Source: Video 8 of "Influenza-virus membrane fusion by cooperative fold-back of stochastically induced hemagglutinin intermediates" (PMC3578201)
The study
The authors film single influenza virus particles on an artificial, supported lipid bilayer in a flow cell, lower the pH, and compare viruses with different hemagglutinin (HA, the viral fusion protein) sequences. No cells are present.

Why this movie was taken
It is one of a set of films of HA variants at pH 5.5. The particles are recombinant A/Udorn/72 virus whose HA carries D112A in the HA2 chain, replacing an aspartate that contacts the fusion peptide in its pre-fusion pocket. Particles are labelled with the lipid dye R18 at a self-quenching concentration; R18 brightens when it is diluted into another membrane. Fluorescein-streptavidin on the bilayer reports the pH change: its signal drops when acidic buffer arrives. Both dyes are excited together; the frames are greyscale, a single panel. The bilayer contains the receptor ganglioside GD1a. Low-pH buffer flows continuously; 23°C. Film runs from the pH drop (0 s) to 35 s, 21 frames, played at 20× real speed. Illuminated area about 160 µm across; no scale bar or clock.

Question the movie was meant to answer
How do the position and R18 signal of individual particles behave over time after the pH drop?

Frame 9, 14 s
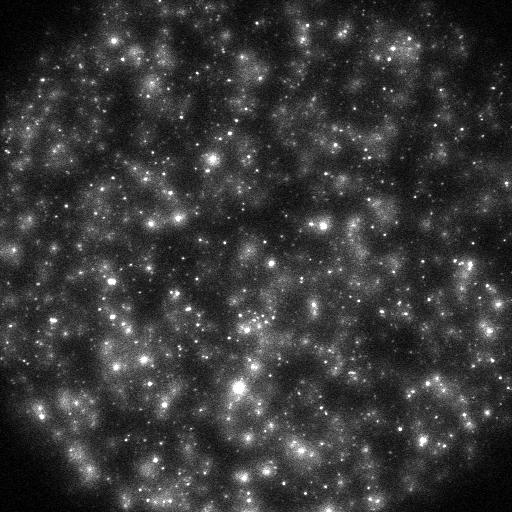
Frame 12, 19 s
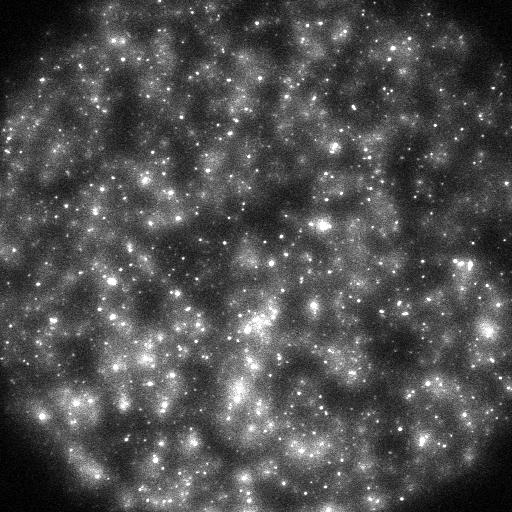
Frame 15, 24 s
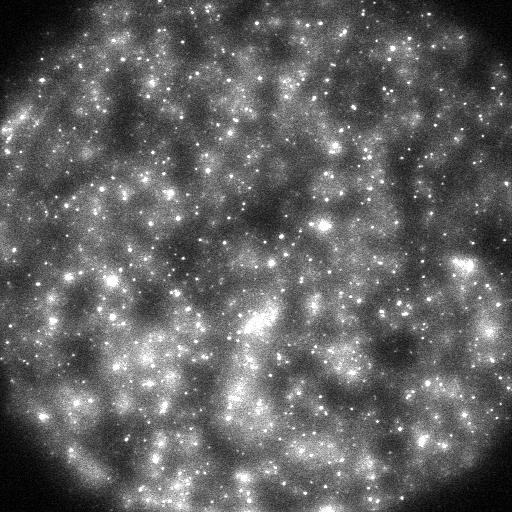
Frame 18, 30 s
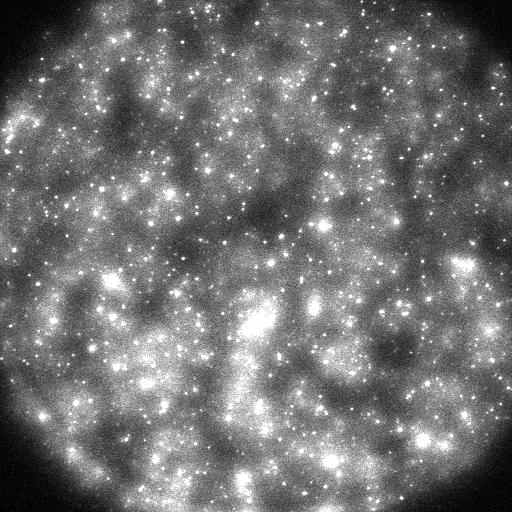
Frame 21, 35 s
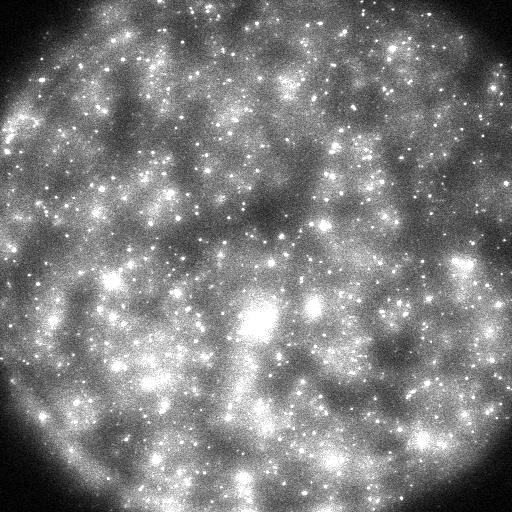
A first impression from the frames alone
Dense cluster keeps gaining R18 for about 20 s instead of draining: source, trap or sink. Seen: separate points at 12-14 s gain haze by 16 s, share one cloud by 18-19 s, then brighten and widen until 35 s, with a centre near the recording's ceiling. Isolated flares lose their cores in a few seconds. Inference: members may fire in turn, or packed particles may slow lipid escape. A third option is that the cluster sits on extra membrane (vesicles, a multilayer patch, or viral envelopes already joined to the bilayer) that collects R18 released elsewhere. Source and sink predict opposite dye flow at the rim.

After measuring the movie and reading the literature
Crowded virus patch fires in turn and glows
A tight group of flu virus particles brightens into one lasting cloud after at least six spots in it release dye one after another; this and the general brightening of the field explain most of it, but it sits at the top of the expected range and a small membrane defect under the group was not excluded.

Influenza particles loaded with self-quenched R18 flare when their outer membrane merges with the bilayer, and the dye spreads as a cloud. The first reader saw a dense group that, instead of draining, became a growing bright cloud, and asked whether it was a source, a trap or a sink.

Saturated 8-bit frames and the lack of a bilayer marker mean the decisive tests could not be run: a full dye budget, a direct look for extra membrane, and dye exchange.

The cloud is real. The film is steady and not rescaled, and the cluster rises well above its surroundings from frame 9. But a third of the inner pixels are near the ceiling at frame 15 and 87% at frame 21. In the least clipped ring the excess over the surroundings levels off from about frame 12 to 16, then rises again after a neighbour flares at frame 17. The apparent 20 s of gain is about 12 s of local release, followed by the rise of the entire field, a new neighbour and clipping.

The likeliest explanation is a crowded source. Six sites, in a cluster of 13-16 detected particles, flare one after another between frames 6 and 12; the other particles were not timed. The disc's starting signal is at the field's 99th percentile, and its outflow-corrected release follows the field's time course. Brightness falls outward, so in a uniform bilayer dye leaves the cluster.

The amount speaks partly against this. By frame 13 the cluster has released about 25 isolated-flare units, 1.5 standard deviations above the regression on starting signal, and more than all 26 signal-matched and all 51 dye-matched discs, which overlap. A diffusion model weighted by starting signal predicts the brightest place at frame 21 but is too dim at frame 12, 165 against 239. Unresolved particles could supply the rest (inference). So could extra membrane: the gaps between spots were slightly bright before any flare, marginally above 13 of 13 crowded controls, and the authors name unfused liposomes as possible defects. A simple reservoir should keep a constant ratio to its surroundings, and it does not, but a mixture is not excluded. Slower spreading in packed places was not detected, in a noisy test.

Lasting clouds appear in 5 of 5 other films opened, including wild-type virus, and late brightness follows starting dye (rho 0.55-0.75). They do not depend on D112A; sequential firing was not scored there.

The paper does not discuss clusters in the passages found, but its Figure 1B trace climbs before and after the tracked virion's spike. An expanding cloud around each hemifused particle is known in the same assay (PMC3150058). This is most likely an ordinary consequence of crowding, useful mainly as a caution for intensity traces in crowded fields.

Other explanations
(1) Extra membrane under the cluster (unfused liposomes, multilayer) that stores dye, usually alongside crowding (about 21%; untested directly). For: before flaring, the area between spots is already 5.9-6.9 counts brighter than its surround, above 13 of 13 crowded null discs in each version of the test, but only just (maxima 5.4-6.3); release above all matched discs; the paper names remaining unfused liposomes as possible. Against: a fixed, fast collector predicts a constant ratio to its surround, but the ratio at r<8 climbs 1.5 to 2.9 (f5-11) as members flare, and at r 16-20 moves 1.78 to 1.50 to 1.65. A slow collector, or collector plus flares, is not excluded. Dim virions or optical halo would give the same early haze.
(2) Slow lipid escape through packed virions or protein (about 8%). For: 8 of 11 events in the cloud give apparent D of 1.7 px2/s or less, below the hand-picked isolated flares (3.8). Against: the 416-event median is 1.24 by the same fit, 1.25 in dense and 1.28 in sparse places, rho -0.01. That fit is noisy, clipped and has no positive control, so its null is weak.
(3) Net inward sink for dye from elsewhere (about 3%): rim gradient and internal flares oppose it; only higher partitioning could rescue it, which is rival 1.
(4) Display artefact alone (about 1%): excluded for onset, but it limits late frames.

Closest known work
Nearest: PMC3150058 (opened): same assay with another dye; an outward expanding cloud around each hemifused particle shows free diffusion in the bilayer; it also warns that surface defects prevent bilayer spreading. Same physics for one particle. What is left as new is only the rough dye budget and flare order for one crowded patch. PMC3578201 (source, opened): same movies, rising local baseline in Fig 1B, unfused liposomes named; no cluster analysis found. PMC4755761 (opened) and PMC3295812 (opened): related single-virion work; nothing on clusters in the passages read. PMC5067655 (abstract only): single-particle hemifusion kinetics by TIRF.

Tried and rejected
Drift, repeated frames, rescaling: rejected. HA-mutant specificity of lasting clouds: rejected, present in 5 of 5 other films. Density-dependent dye slowing: no correlation over 416 events, a weak null without positive control. Constant-ratio reservoir: not matched, though late core values are clipped. Exact flare counting after f15: abandoned because of saturation. Equal release per detected particle: underpredicts the cluster (118 against 239 at f12, 206 against clipped 255 at f21); weighting by starting signal helps but still fails at f12.

